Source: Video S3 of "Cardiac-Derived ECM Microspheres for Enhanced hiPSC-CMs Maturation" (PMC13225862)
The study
The authors make porous microspheres (mean diameter about 210 to 233 µm, depending on formulation) from decellularized pig heart extracellular matrix (dcECM). They seed them with cardiomyocytes derived from human induced pluripotent stem cells (hiPSC-CMs) and compare these with the same cells on flat culture plastic and on flat dcECM hydrogel, asking how the culture surface affects cell structure and function.

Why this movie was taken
It is the microsphere condition, at day 14 of culture, in a set of three calcium recordings (Video S1 plastic, Video S2 hydrogel). The cells stably express the genetically encoded calcium sensor GCaMP (green, brighter when calcium rises) and contract spontaneously; no stimulation is described. Single panel, one channel, no printed clock or scale bar. The methods give 100 frames per second at 512 × 512 pixels for confocal recordings, but this file contains many repeated frames, so real timing is uncertain.

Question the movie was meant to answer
How does the calcium signal in cells on the microspheres behave over time and across the field?

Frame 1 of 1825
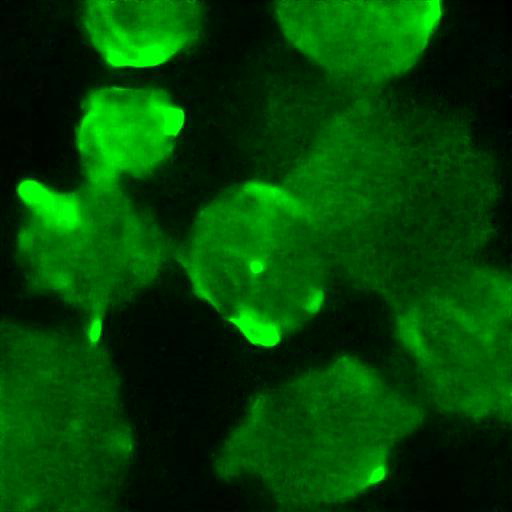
The heart muscle cells here were seeded on porous beads of pig cardiac matrix, so each rounded body is one bead with cells on it, cut through by the optical section. The beads average a little over 200 µm, but the outlines differ in size, partly because the section may cross each bead at a different height. In hiPSC-cardiomyocytes, calcium entering through L-type channels and calcium released from the sarcoplasmic reticulum through ryanodine receptors both feed the transient, and SERCA refills the store (PMC3069979). In cardiac muscle generally, calcium binds troponin C and drives contraction, and the sodium-calcium exchanger helps clear it. Gap junctions can pass the excitation from cell to cell, so a connected layer can fire nearly together. GCaMP reports each cycle as a rise and fall in brightness, somewhat slowed by the sensor's own kinetics. The recording tests whether these transients are regular, and whether they are shared within a bead and between beads.

At this moment the signal is uneven: most beads carry a moderate, diffuse glow, while compact caps and edge patches are much brighter. Those patches are probably thicker cell clusters, cells expressing more sensor, or cells with high calcium just now; matrix autofluorescence may add to the diffuse glow. Narrow bridges seem to join some neighbours, notably along the left-hand chain and toward the central bead, offering possible routes for coupling. One frame cannot distinguish rest from a transient, so this is only a reference level.

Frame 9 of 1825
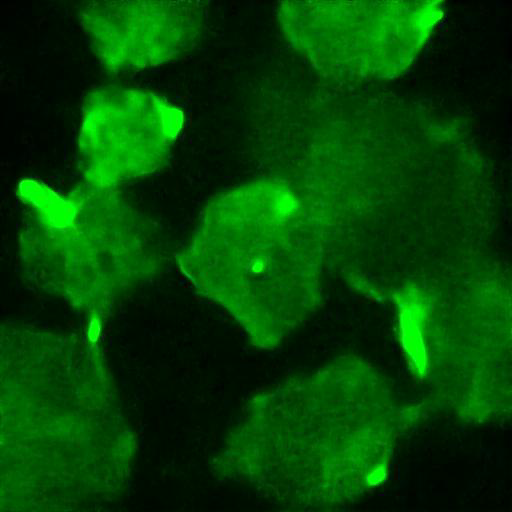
Separate groups of heart muscle cells are at different points of their calcium cycle. The GCaMP signal in the central bead's lower cap drops steeply to the level of its surroundings, and the spot on that bead's flank goes with it, so those two cell groups probably share one beat. The lower crescent of the upper-left bead is fading too. Meanwhile the facing edge of the right-hand bead doubles in brightness within eight frames, as a calcium release would. SERCA and the sodium-calcium exchanger are probably clearing calcium in the first groups just as the right-hand one fires, so these beads are not being excited together; one such moment cannot say whether they are uncoupled or coupled with a delay.

The bead outlines and inner folds also look different in every frame, but these details do not carry over from one frame to the next, so they are recording noise and not contraction. The rod and the bridge in the left-hand chain stay bright throughout, fitting high sensor content or sustained calcium. The caps that faded make a fixed difference in thickness or expression insufficient for those patches.

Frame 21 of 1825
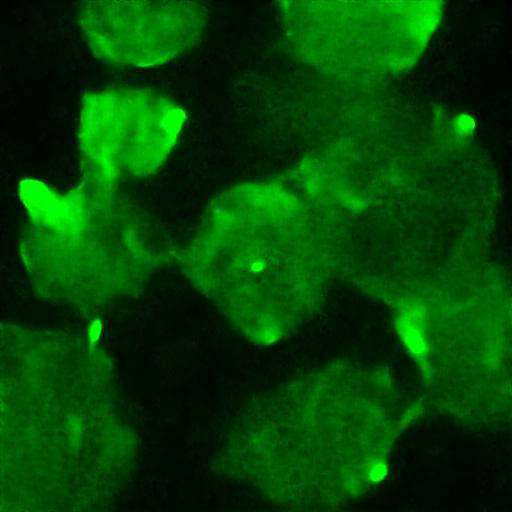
A new group of heart muscle cells fires while the last one recovers. The compact body on the rim of the large faint bead almost triples in brightness and peaks now, which is a calcium transient in a small cell cluster that was nearly invisible at rest. A small patch on the lower bead's flank, facing the right-hand bead, brightens only briefly just before. The right-hand bead's edge is meanwhile past its peak and fading slowly, as expected while SERCA and the sodium-calcium exchanger clear calcium. The central bead's cap and the upper-left crescent stay at rest, so there is still no rise common to the field.

Strands seem to appear between the middle chain bead and the central bead and between the lower and right-hand beads, and the upper-right bead seems to glow more broadly. None of these holds from frame to frame, so they cannot be taken as new links, movement or a calcium rise. Each firing patch, by contrast, stays in its place and rises or falls over several frames.

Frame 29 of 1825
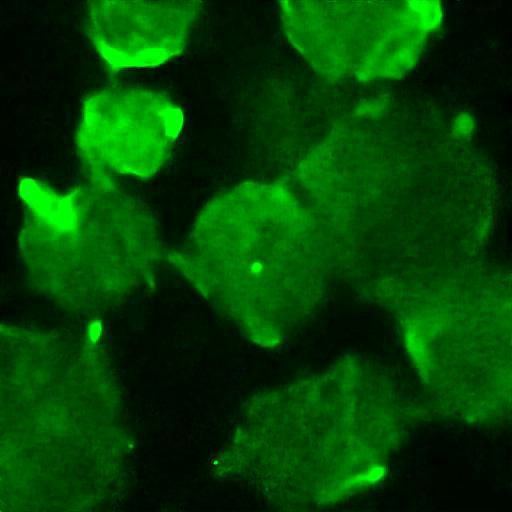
The heart muscle on the upper-left bead fires. Its lower crescent goes from rest to full GCaMP brightness within four frames and then starts to fade, a fast rise and slower fall that fits release from the sarcoplasmic reticulum followed by clearance. The whole crescent rises together, so the cells along this edge are probably joined by gap junctions.

The neighbours are elsewhere in their cycles. The right-hand edge is nearly back to rest, the body on the large faint bead's rim has just passed its peak, and the central bead's lower cap remains quiet. Four cell groups have now been seen to rise or fall at four different times, so no field-wide wave is reaching them together.

The lower bead's compact body, the strand toward the central bead and the folds in the upper-right bead change shape without any carry-over from frame to frame, so they say nothing about movement or calcium. The bright spot in the central bead and the chain's rod keep their positions.

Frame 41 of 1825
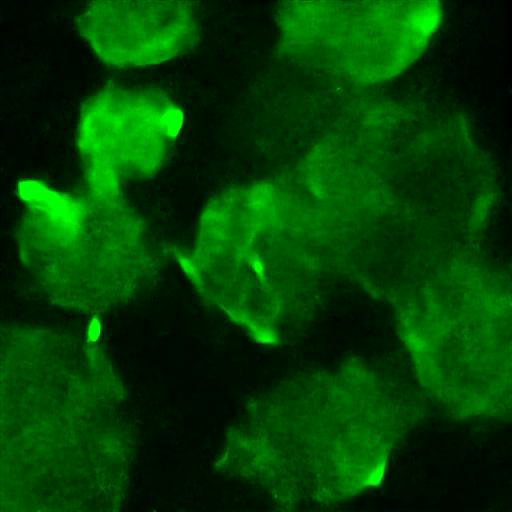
The muscle on the upper-left bead completes its transient. The crescent's GCaMP signal falls progressively and is close to its resting level by the end, about 18 frames after it rose, which is the time clearance by SERCA and the sodium-calcium exchanger appears to need here, with some lag added by the sensor. The body on the large faint bead's rim has also returned close to rest, and the right-hand edge is quiet. The central bead's lower cap has not fired again since it faded at the start.

All the groups seen firing are therefore near rest together for a moment, which gives a baseline for each of them. That they come to rest together need not mean a shared rhythm, because they fired at different times.

The central bead's spot looks smeared among folds, and a link in the left-hand chain looks stouter, but such details differ at random between frames and are not evidence of tissue sliding through focus. The chain's bright rod and caps hold position, and no calcium rise spreads across the field.

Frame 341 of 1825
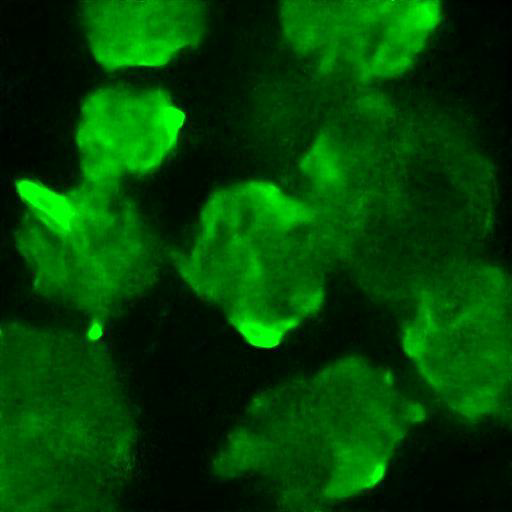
The muscle groups have kept firing, and each keeps its own pace. Since the last note the upper-left crescent has fired ten times, about every 31 frames, the right-hand edge eight times, about every 36, and the central bead's lower cap six times, about every 50. With such different intervals the order cannot stay fixed. Around frame 51 the crescent and right-hand edge rose together, around 140 the crescent and cap did, and in the latest stretch the right-hand edge fired while the cap was fading, the crescent about 20 frames later, and then the cap. So each group probably has its own pacemaker cells, with little or no excitation crossing between these beads.

Within the central bead the picture differs: the lower cap and the spot on its flank light up together, so excitation seems to pass around that bead's edge. The beads hold their arrangement, and no beat-linked movement of their outlines can be made out. The chain's rod and small connecting cap remain bright without pulsing, though they are bright enough that a small transient could be hidden. No rise shared by all beads appears.

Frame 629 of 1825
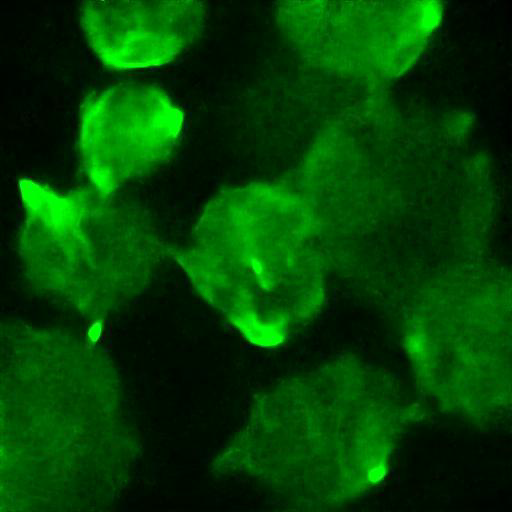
The muscle groups keep beating at separate rates, so their relative timing keeps shifting. In the latest stretch the right-hand edge fires at about frame 587 as the central cap is fading, the upper-left crescent follows at about 599, the cap with its flank spot at about 619, and the crescent again at about 628. Between frames 341 and 629 the crescent has fired ten times, the right-hand edge seven and the cap five. A single excitation passed round the beads with a fixed delay would give equal counts, so independent pacing in each cell group is the better reading. It also explains why the crescent can brighten twice between two beats of the cap.

One group behaves differently. Muscle on the edge of the large faint bead, beside the central bead, lit up around frame 469 and stayed bright for more than 20 frames, longer than the other patches, after being silent until then. It may be a cluster that usually fails to reach threshold.

The slow decline of the right-hand edge fits calcium clearance by SERCA and the sodium-calcium exchanger. GCaMP brightness at each peak has not changed, and no field-wide calcium rise occurs.

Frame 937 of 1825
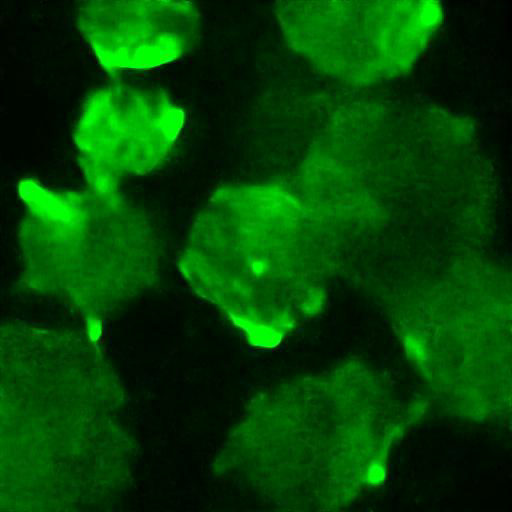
The muscle groups keep their separate rhythms, with no loss of GCaMP peak height, so there is no sign of rundown, arrest or sustained calcium overload in them. Since the last note the upper-left crescent has fired ten times, the right-hand edge eight and the central cap six. The two fastest groups drifted into step around frame 783, rising together, and are well apart again now: the right-hand edge fires at about 914, the cap and flank spot at about 928, and the crescent at about 903 and 934. Passing in and out of step is what uncoupled pacemakers do, so the overlap of the right-hand edge and the cap in this stretch is probably chance and not delayed excitation.

The muscle on the large bead's edge beside the central bead fired a second time, from about frame 777 to 805, again longer than its neighbours. It had been silent for some 300 frames in between.

Sharp folds that seem to appear in several beads at once do not persist into the next frame and keep no time with the beats, so they do not show a shared movement. Contraction strong enough to shift the bead outlines is not detectable in this section.

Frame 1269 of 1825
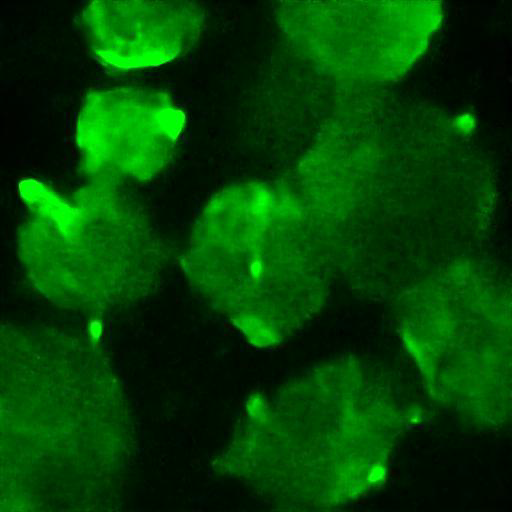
The heart muscle remains rhythmic at its separate sites, with steady GCaMP peaks, so neither rundown nor calcium overload is evident in the cycling groups. Since the last note the upper-left crescent has fired eleven times, the right-hand edge eight and the central cap six. The timing has shifted again: the crescent and right-hand edge rose together at about frame 1235, while the cap had fired some 20 frames earlier. The crescent fires twice between two beats of the cap simply because its cycle is shorter, about 30 frames against roughly 50. The cap is just starting to rise as this stretch ends.

The muscle on the edge of the large faint bead, beside the central bead, fired twice more, from about frame 953 to 985 and from 1221 to 1253. It brightens and fades in one place without sliding, as a calcium rise would, and lasts about twice as long as a beat of its neighbours. Such rare, long events suggest poorly excitable or slowly clearing cells, though neither was measured. The compact body on the large bead's far rim is also a pulsing cell group, firing here about every 48 frames.

No bead-wide or field-wide calcium rise appears.

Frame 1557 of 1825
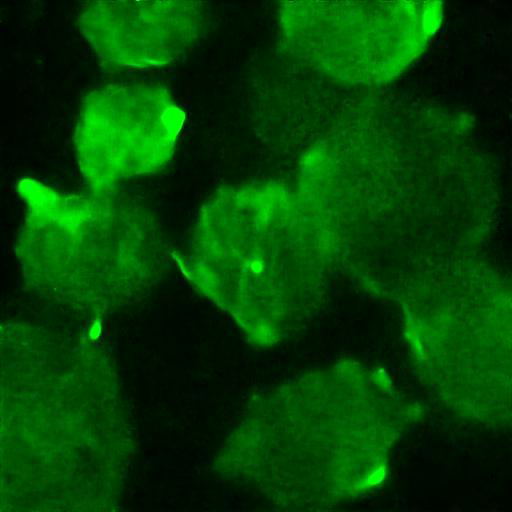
The muscle groups stay active, but the central bead's lower cap is now in an unusually long pause. It last fired at about frame 1491 and has not fired again in the 66 frames since, although its usual interval is about 54. The small bright tip it seems to show is no more than its resting signal. A delayed pacemaker potential or one failed beat could explain this. Its neighbours carry on through the pause: the right-hand edge fires at about 1519 and the upper-left crescent at about 1531, each at its normal spacing. If excitation crossed freely between these beads, those beats should have triggered the resting cap, so this pause is further evidence against strong coupling.

Since the last note the crescent has fired nine times, the right-hand edge seven and the cap five. Peak GCaMP brightness is unchanged in all three.

The bridge between the second and third chain beads looks different in each frame, but without any continuity, so it is noise and not moving tissue; a contact between these beads is present throughout. The rod and second-bead cap stay bright, saturated enough to hide smaller transients, and no field-wide rise appears.

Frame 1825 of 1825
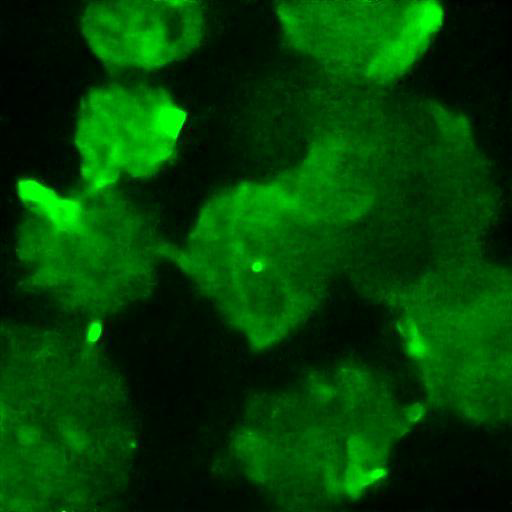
The heart muscle ends the recording still cycling, with the bead arrangement intact and no sign of arrest or sustained calcium overload in the groups that beat. The right-hand edge fires at about frame 1791, the upper-left crescent at about 1803, and the central bead's cap with its flank spot at about 1806, together with the body on the large faint bead's rim. The cap has been firing again since its long pause, at full strength. The crescent and cap rise almost together this time, but only because their different rhythms happen to meet: in this last stretch the crescent fired nine times, the right-hand edge seven and the cap five.

The right-hand edge and cap rise faster than they fade, as expected if calcium is released quickly and cleared more slowly by SERCA and the sodium-calcium exchanger, with some lag from the sensor. The apparent edge band on the upper-right bead and the streak on the lower bead do not follow these beats.

Overall, the movie supports several small groups of heart muscle cells, each with a sustained rhythm of its own, coupled within a bead edge but not visibly from bead to bead. Contraction may accompany each transient, but this section does not show it.

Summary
Human heart muscle cells on porous cardiac-matrix beads fire calcium transients from frame 1 to 1825, but in small separate groups. In hiPSC-cardiomyocytes, calcium entry through L-type channels and release from the sarcoplasmic reticulum both feed the transient, and SERCA refills the store (PMC3069979). GCaMP reports this cycle. Three larger patches beat at three rates: the upper-left crescent 60 times, about every 30 frames; the right-hand bead's edge 46 times, about every 40; the central bead's lower cap 33 times, about every 54. A body on the large faint bead's rim beats about every 48 frames, and smaller patches pulse too. Each rises quickly, fades more slowly, and shows no rundown of its peak. Their relative timing drifts throughout: the crescent and right-hand edge rise together near frames 51, 783, 1235 and 1563 and apart in between. Muscle between the central and large faint beads fires only four times, near frames 469, 781, 957 and 1225, for more than 20 frames each. Pulsing patches fill under a tenth of the bead area; the rest shows no detectable transient. Changing folds, strands and outlines have no continuity from frame to frame and do not follow the beats, so they are recording noise; no contraction is resolved here.

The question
Largely answered. Over time, the signal in each active patch is rhythmic and sustained. The crescent is very regular (intervals vary by about 5%), while the right-hand edge and cap vary by about 13 to 15%. Across the field, the patches are not synchronized: the crescent, right-hand edge and cap show no preferred phase relative to one another over the whole recording, and no rise is common to all beads. Within one bead there is coordination: the central cap and its flank spot, over a third of a bead apart, rise together on all 33 beats. In the companion recordings on plastic and on flat hydrogel, most of the active area rises and falls together, but these are connected cell sheets in single fields, so this comparison does not rank the surfaces. The saturated rod and small caps could hide transients, weak interactions cannot be excluded, and beat rates in seconds cannot be given, because real frame timing is uncertain.

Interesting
1. The beads beat as independent pacemakers although several appear to touch. Human stem cell-derived cardiac clusters placed in contact were beating in step when recorded three days later (PMC8178324), so functional bridges between these beads may still be missing, or may be made of matrix or non-muscle cells. I am sure of the different rates and unsure of the cause. Connexin-43 and troponin staining of the contacts, and imaging the same beads on later days, would test it.

2. The central cap paused for about 80 frames, from 1491 to 1571, while its neighbours kept beating at their normal spacing. The right-hand edge also varies, yet the crescent stays regular in the very same frames, so repeated frames cannot explain that variation. It probably reflects pacemakers of unequal stability, perhaps in smaller or less mature cell groups. I am sure of the variation and unsure of its origin. Pacing one bead and recording the others would test both stability and coupling.

3. Muscle between the central and large faint beads stays silent for about 180 to 310 frames between its four long events. It could be a poorly excitable cluster, or cells that clear calcium slowly. I am sure of the four events, not of the mechanism. Voltage and calcium imaging together, with caffeine to test the store, would separate weak excitation from altered calcium handling.

